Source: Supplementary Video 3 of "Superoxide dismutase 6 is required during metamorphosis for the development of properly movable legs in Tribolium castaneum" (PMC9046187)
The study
The authors inject double-stranded RNA to lower expression of TcSOD6, a gene of the superoxide dismutase (antioxidant enzyme) family, at different stages of the life cycle, and examine the resulting adults. Control beetles receive dsRNA for TcVer, an eye-pigment gene.

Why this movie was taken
It belongs to a comparison of injection times. This beetle (GA-1 strain) was injected with TcSOD6 dsRNA (600 ng in 200 nL) immediately after adult eclosion; by the methods, such animals were examined as 5-day-old adults. Companion movies show the TcVer control for this injection time and beetles injected just before pupation. Single panel, colour digital light microscopy of one whole beetle, seen from its underside on a pale blue background, head towards the top. There is no fluorescent marker; colours are natural. No clock or scale bar is visible in the frames supplied, and the frame interval is not given. Many frames are duplicates.

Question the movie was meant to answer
How does a beetle injected with TcSOD6 dsRNA as a new adult move its legs?

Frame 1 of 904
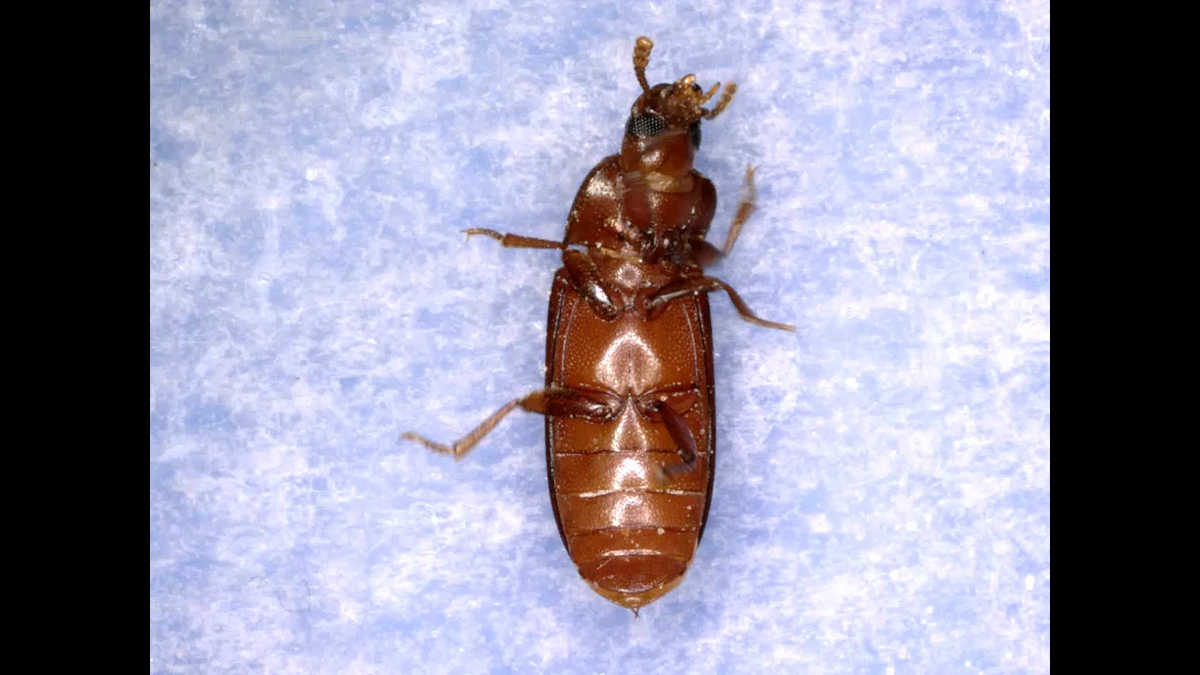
The subject is a whole adult flour beetle lying on its back, with its three pairs of jointed thoracic legs free to move. In insects generally, motor neurons in the thoracic ganglia drive antagonistic muscles in the thorax and leg segments. Rhythm-generating circuits set the alternation, while sensors of joint position and load adjust it. Loss of ground contact under the tarsi usually triggers searching and righting movements, so this posture tests the motor system without body weight on the legs.

Superoxide dismutases convert superoxide to hydrogen peroxide and oxygen. Here TcSOD6 was targeted only after eclosion, once the adult nervous system and legs had largely been built, so the movie asks whether lowering it then still impairs leg control. Its reddish-brown, tanned cuticle fits a mature adult.

The beetle is alive and probably already moving: the forelegs are smeared, one streaking across the prothorax and head, and the hind leg folded over the abdomen is blurred toward its tip. The middle legs and the outstretched hind leg are sharp, so they are momentarily slower or still. All six legs appear to be present, and they are held in different poses rather than uniformly curled. One frame cannot show rhythm, coordination or strength.

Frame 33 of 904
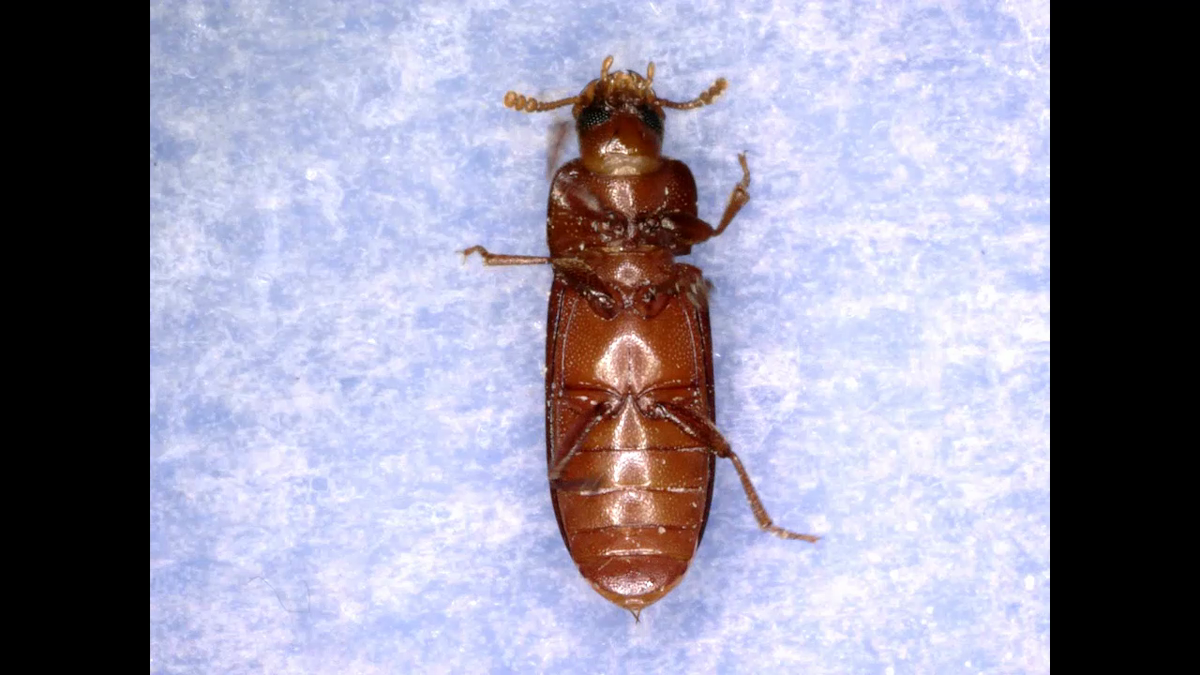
The beetle drives most of its legs through fast, repeated strokes, so its motor neurons can still recruit the leg muscles after TcSOD6 dsRNA. The hind legs begin in opposite phases, the right extended and the left folded, then pass through a moment with both out. After that the left hind leg swings out every eight to ten frames, while the right only bends beside the abdomen, so they do not keep strict alternation. The left middle leg cycles faster, folding against the thorax and reaching out again about every six frames, so the two left legs do not share one simple rhythm here. The forelegs sweep over the prothorax, the right one ending beside the head.

The right middle leg moves least, staying stretched out with only slight changes of angle. It may be bracing on the substrate or be poorly driven; this short stretch cannot separate these. The head and prothorax swing back into line with the abdomen and the antennae spread, so neck and thoracic muscles work too. The beetle is probably searching for a foothold, but the abdomen barely moves and it does not right itself.

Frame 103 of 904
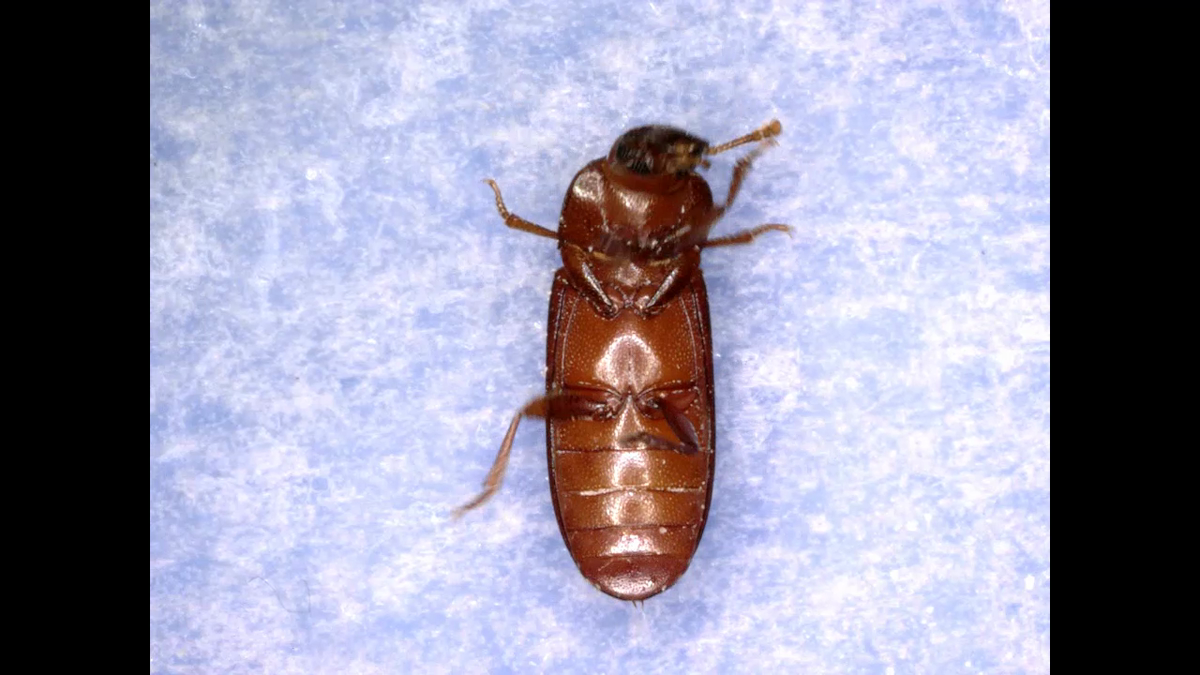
The beetle keeps cycling its legs through two leftward tucks of its head, and only at the end settles its middle legs into a paired, spread posture. The left middle leg folds and reaches outward again and again, often smeared. It stays out only for about the last fifteen frames, until it nearly mirrors the right one. The right middle leg also shifts its tibia and tarsus, so it is not immobile. The near symmetry favours bracing over a one-sided weakness, but it is brief, and tarsal grip cannot be seen.

The hind legs stroke irregularly. The left swings out at least five times and is held straight out as the second tuck begins. The right makes fewer strokes, once with both legs out together, and it ends extended with the left folded. The forelegs sweep across the prothorax and beside the head.

The prothorax tilts as the head turns sharply ventrally and toward the beetle's left, straightens, then tilts the same way again. Neck and thoracic muscles are probably adding to a righting attempt, but the beetle remains on its back. Without the TcVer control, this irregularity cannot be assigned to TcSOD6 loss.

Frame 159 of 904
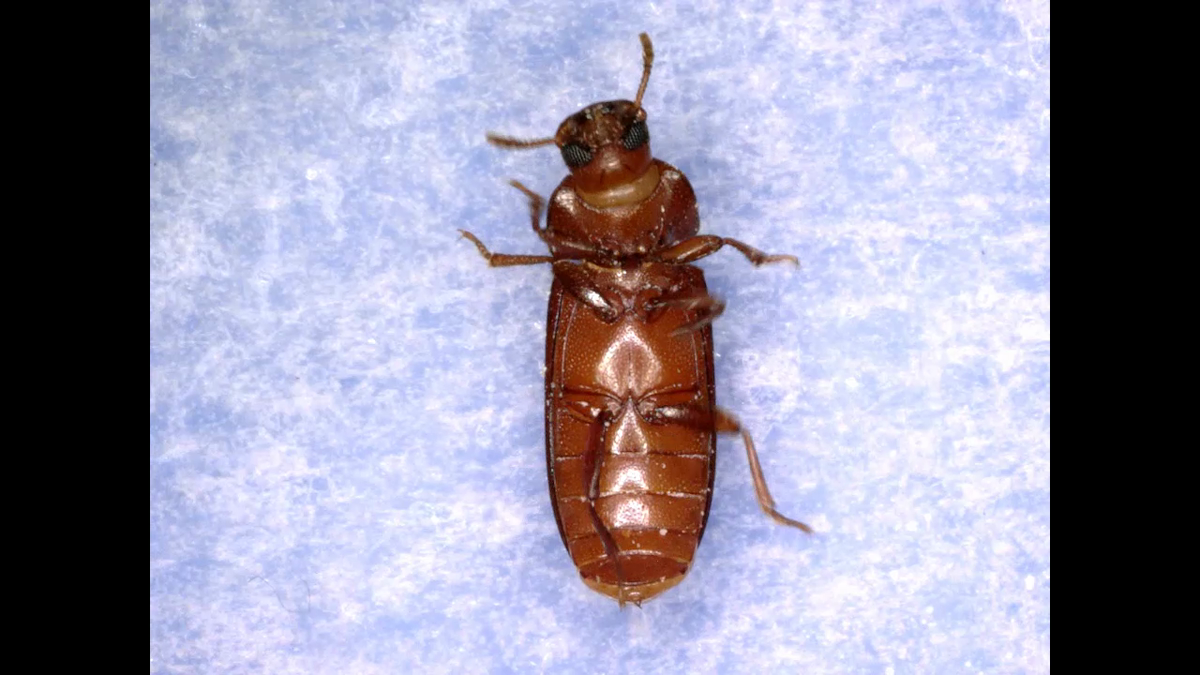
The beetle keeps its left middle leg cycling, so the paired spread posture was temporary. That leg repeatedly folds across the thorax, reaches outward and back, then folds again, smeared by its speed. The right middle leg stays stretched out with only small changes of angle. This weakens my earlier argument that symmetry favours bracing: the asymmetry has returned, and may reflect one-sided bracing or reduced drive to that leg.

Both hind legs make full strokes, but not in step. The left swings out about every eight to ten frames. The right swings out fully several times in the first half, once with both legs extended together, then makes smaller strokes beside the abdomen while the left keeps going. The sides therefore seem only loosely coupled. At the end the left is extended and the right lies back along the abdomen.

The head extends, tucks, then extends again toward the beetle's right, exposing the pale neck membrane, while the forelegs end spread on opposite sides. Neck and leg muscles are therefore still recruited repeatedly, probably for searching and righting, but the beetle stays on its back. Supine struggling can itself be irregular, so this does not establish a TcSOD6 effect.

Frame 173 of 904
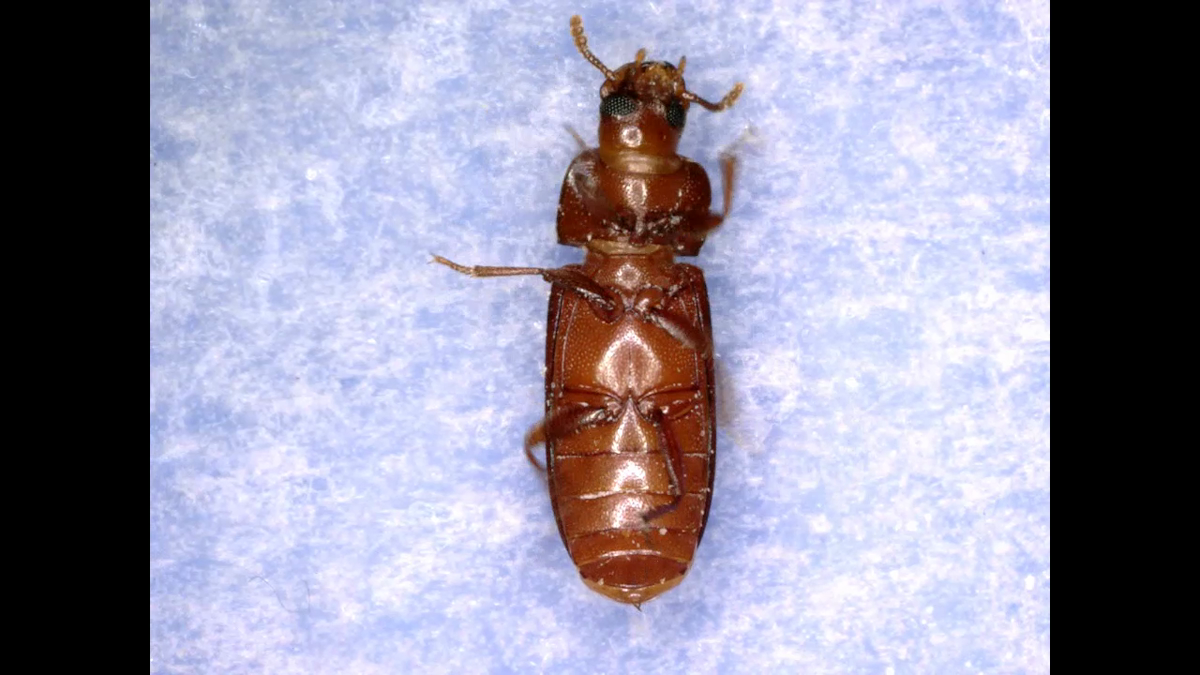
The beetle's leg rhythm looks more orderly in this stretch. The hind legs twice follow the same order: the left extends, both fold over the abdomen, then the right flexes out at the side. This weakens my earlier suggestion of loose left-right coupling, although two sampled cycles could still miss intervening swings. The left middle leg is folded when the left hind leg extends, and reaches outward when that leg folds and the right emerges. In walking insects, neighbouring legs on one side often alternate in this way, so circuits linking the thoracic ganglia probably still coordinate them without weight-bearing contact.

The right middle leg remains extended and does not join the cycle. It does change angle as the body straightens, which fits bracing, but weak drive remains possible. The head and prothorax realign and extend forward, opening the membrane between prothorax and mesothorax, while the forelegs sweep forward. The beetle probably redirects its search, yet remains on its back.

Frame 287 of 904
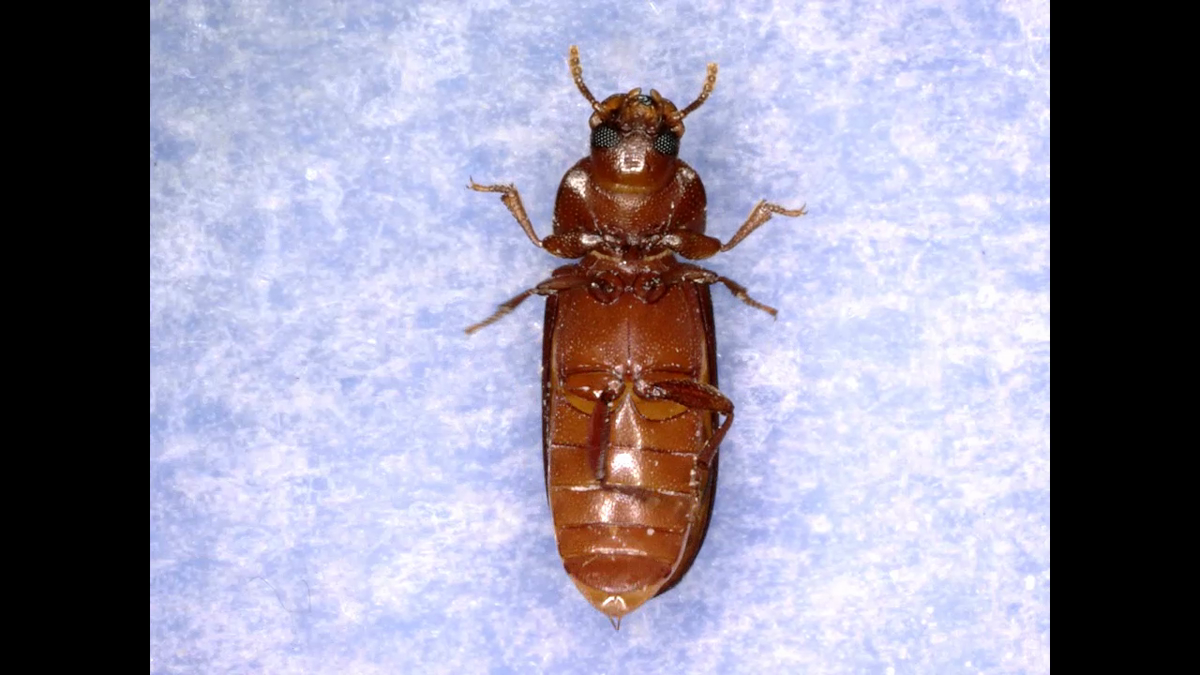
The beetle shifts from leg cycling to what is probably a whole-body righting attempt. For the first half the forelegs keep sweeping, the left middle leg and both hind legs keep stroking, sometimes with both hind legs out together, and the head makes a quick leftward tuck. The right middle leg then angles backward and folds fast along the thorax, smeared by its speed. This corrects my repeated suggestion that it stays out of the cycle, and makes persistent weak drive less likely.

The forelegs and middle legs then settle into near mirror-image spread pairs. Meanwhile the head draws back and the underside tilts, exposing pale cuticle just behind the hind-leg bases. The abdomen lifts or draws in until the wing-cover tips show beyond it, then pushes out again and bares pale membrane at its own tip. Trunk and abdominal muscles are probably arching the body while the front four legs seek purchase. The hind legs remain asymmetric: the right swings forward, then lifts over the abdomen, while the left is held bent. The beetle stays on its back, and whether its tarsi grip cannot be seen.

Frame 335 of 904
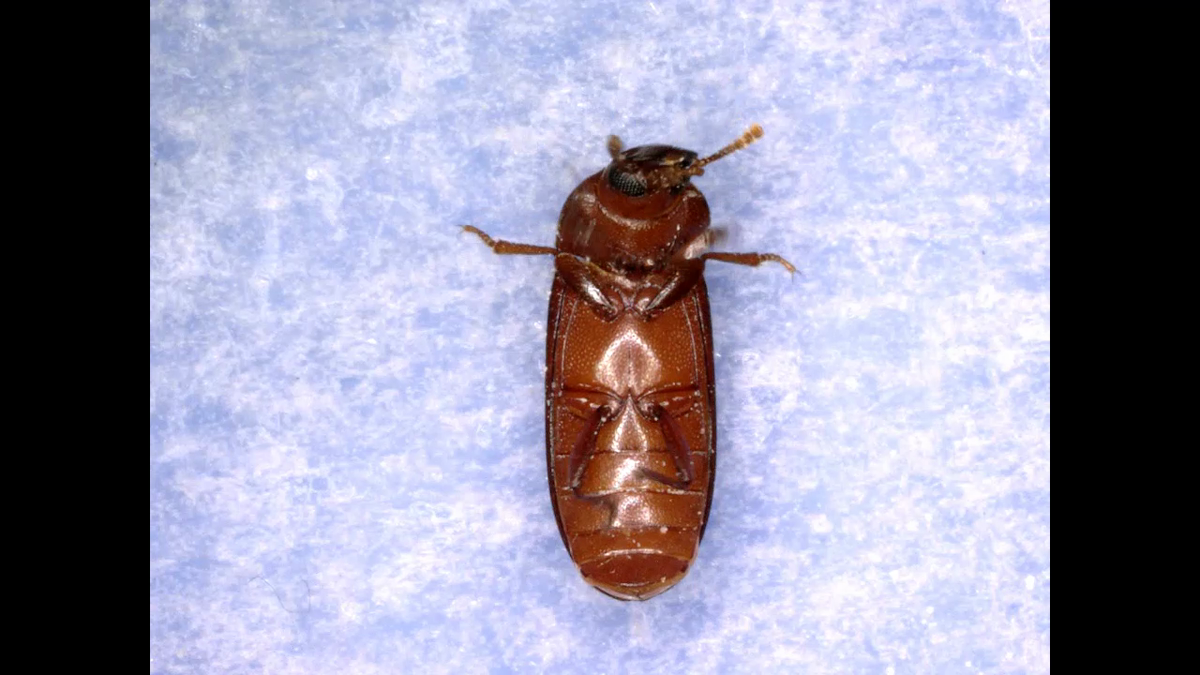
The beetle abandons its arched posture, restarts its hind legs and then tucks its front end, without turning over. The four-leg spread persists at first while the right hind leg folds, then swings out quickly. Both hind legs briefly flank the abdomen as the head and prothorax stretch forward and open the joint to the mesothorax. The underside then tilts back, hiding the abdominal tip and the pale cuticle behind the hind-leg bases. Trunk muscles have probably released or reversed the pitch.

The hind legs return to fast strokes. Three times the right swings out and the left follows almost at once, about every eight frames, before both fold over the abdomen. This is an orderly right-then-left sequence, so circuits on the two sides can still be coupled. The forelegs sweep fast enough to smear. The right middle leg folds and re-extends, confirming that it can swing. The middle legs end as a mirror-image pair, femora angled forward and tarsi reaching outward. Meanwhile the head turns toward the beetle's left and the prothorax closes against the mesothorax, probably by ventral flexion. This shows flexible recruitment of legs and trunk, but effective foothold or push is still not evident.

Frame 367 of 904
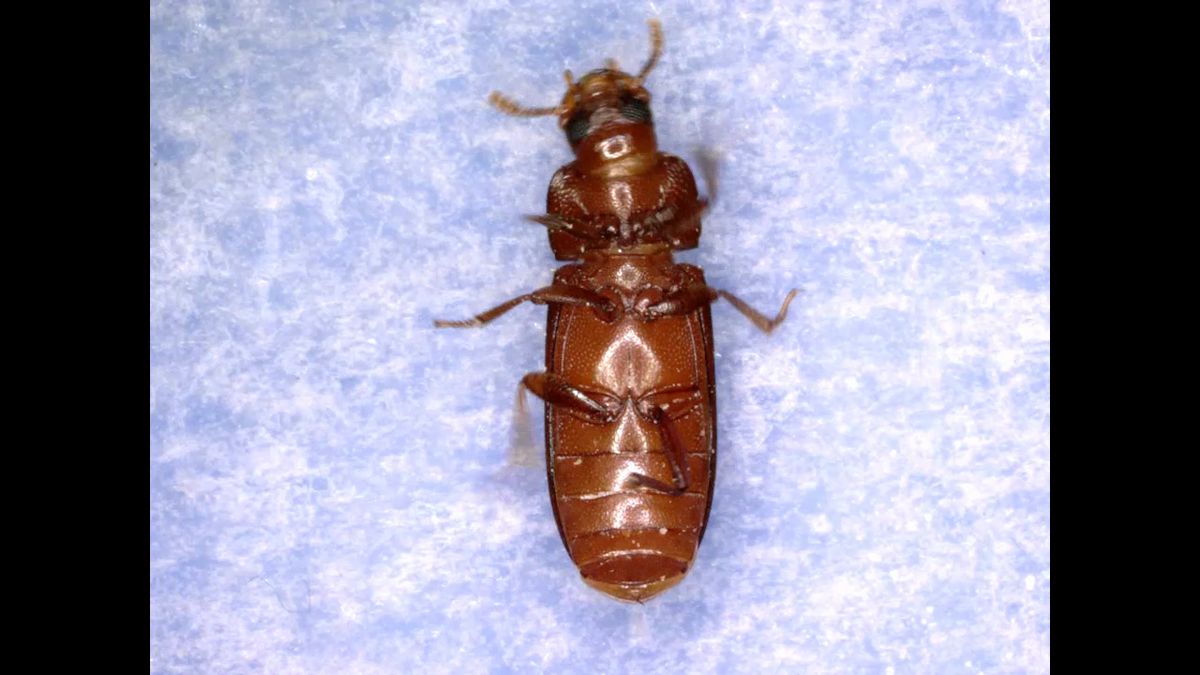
The beetle keeps its front end tucked for most of this stretch while its hind legs carry on cycling, then releases it. The right hind leg swings out four times, once held forward and often smeared, with short folds over the abdomen between. The left makes smaller strokes beside the abdomen, more often as the right folds, although both are briefly out together early on. The left middle leg angles backward as the left hind leg emerges and reaches more sideways when that leg folds. This repeats the earlier same-side pairing and supports central coupling between legs.

The right middle leg again stays outstretched, moving only modestly until it angles back near the end, so it is probably searching or bracing with a smaller stroke. The left foreleg swings out beside the left middle leg, then folds back across the prothorax.

The head extends once briefly, tucks repeatedly toward the beetle's left, then stretches forward with the prothorax, exposing the neck membrane and opening the joint to the mesothorax. Leg and trunk muscles thus remain responsive, but the abdomen barely shifts and the beetle gains no visible righting.

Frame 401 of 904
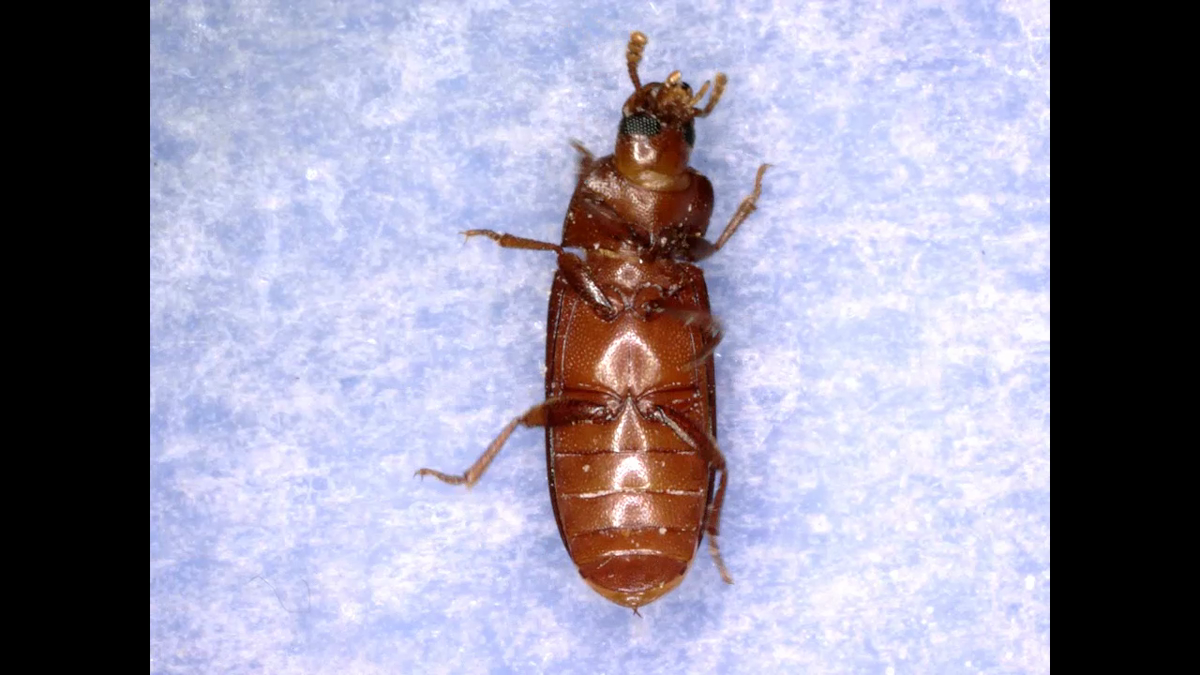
The beetle moves from leg cycling into a twist of its front end, probably another righting attempt. The head first tucks toward the beetle's right, while the left foreleg and middle leg reach out side by side. It then extends and swings left, and the prothorax rolls enough to expose its right flank and turn the right eye toward the viewer. The abdomen hardly follows, so the torque probably comes from neck and prothoracic muscles and is not transmitted rearward.

The right middle leg smears through a fast swing, then moves from backward-angled to sideways to forward-reaching as its left partner folds across the thorax, still moving. This corrects my suggestion that it works with a reduced stroke: its use varies, so a fixed deficit is unlikely.

The hind legs pass from both folded to right-extended to a brief mirror-image spread, before the left returns along the abdomen. This, with the right middle and hind legs extended together, weakens my case for steady alternation. Coupling between legs seems flexible, but the beetle remains on its back.

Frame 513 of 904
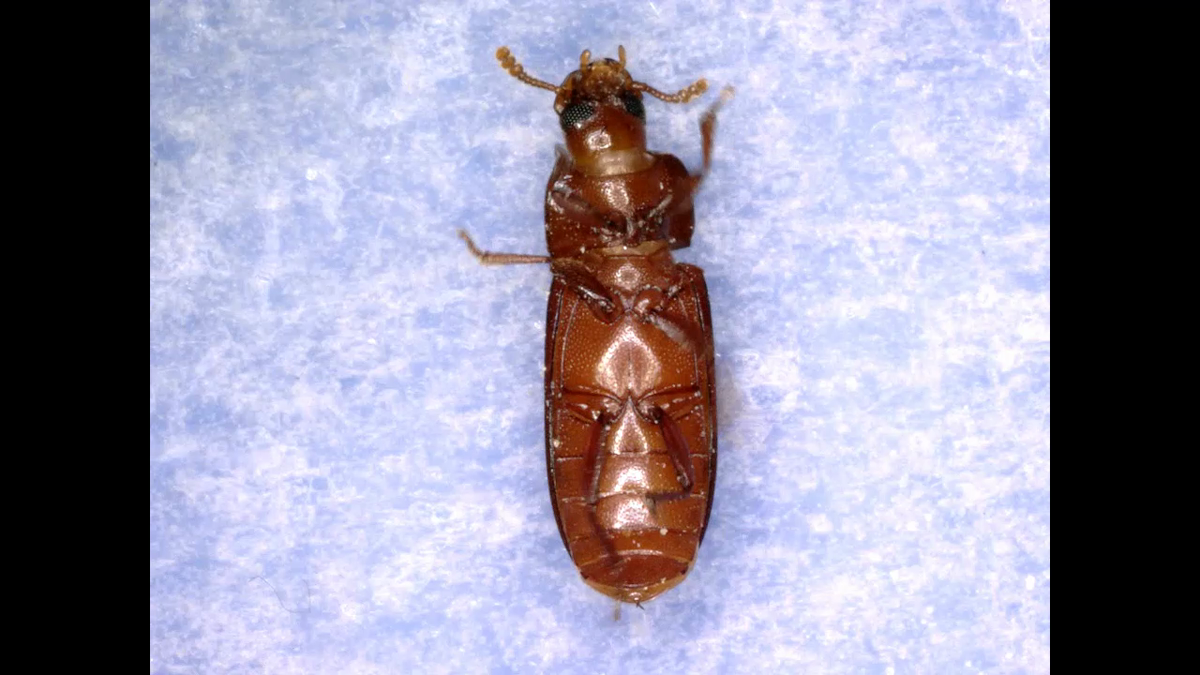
The beetle keeps repeating the front-end twist, probably as a series of failed righting attempts. It straightens its head and spreads its antennae, turns left as the prothorax closes against the mesothorax, and extends again. It then tucks the head hard, ventrally and to the left, before re-extending and finally realigning with the joint reopened. Neck and prothoracic flexors and extensors are thus still recruited in alternation, but the abdomen barely follows.

The left hind leg swings out repeatedly, roughly every eight to ten frames, and the left middle leg tends to be folded when it does. This restores some support for same-side coupling, though the match is loose. The right hind leg works in bouts: it is held far out while the front end re-extends from the first turn, swings again after the hard tuck, and otherwise stays near the abdomen. The forelegs keep sweeping.

The right middle leg is mostly outstretched, mainly changing tibial angle, but it swings back once while the right hind leg is out. Since it also swung earlier, bracing opposite the left-directed twist is plausible, but no grip is visible.

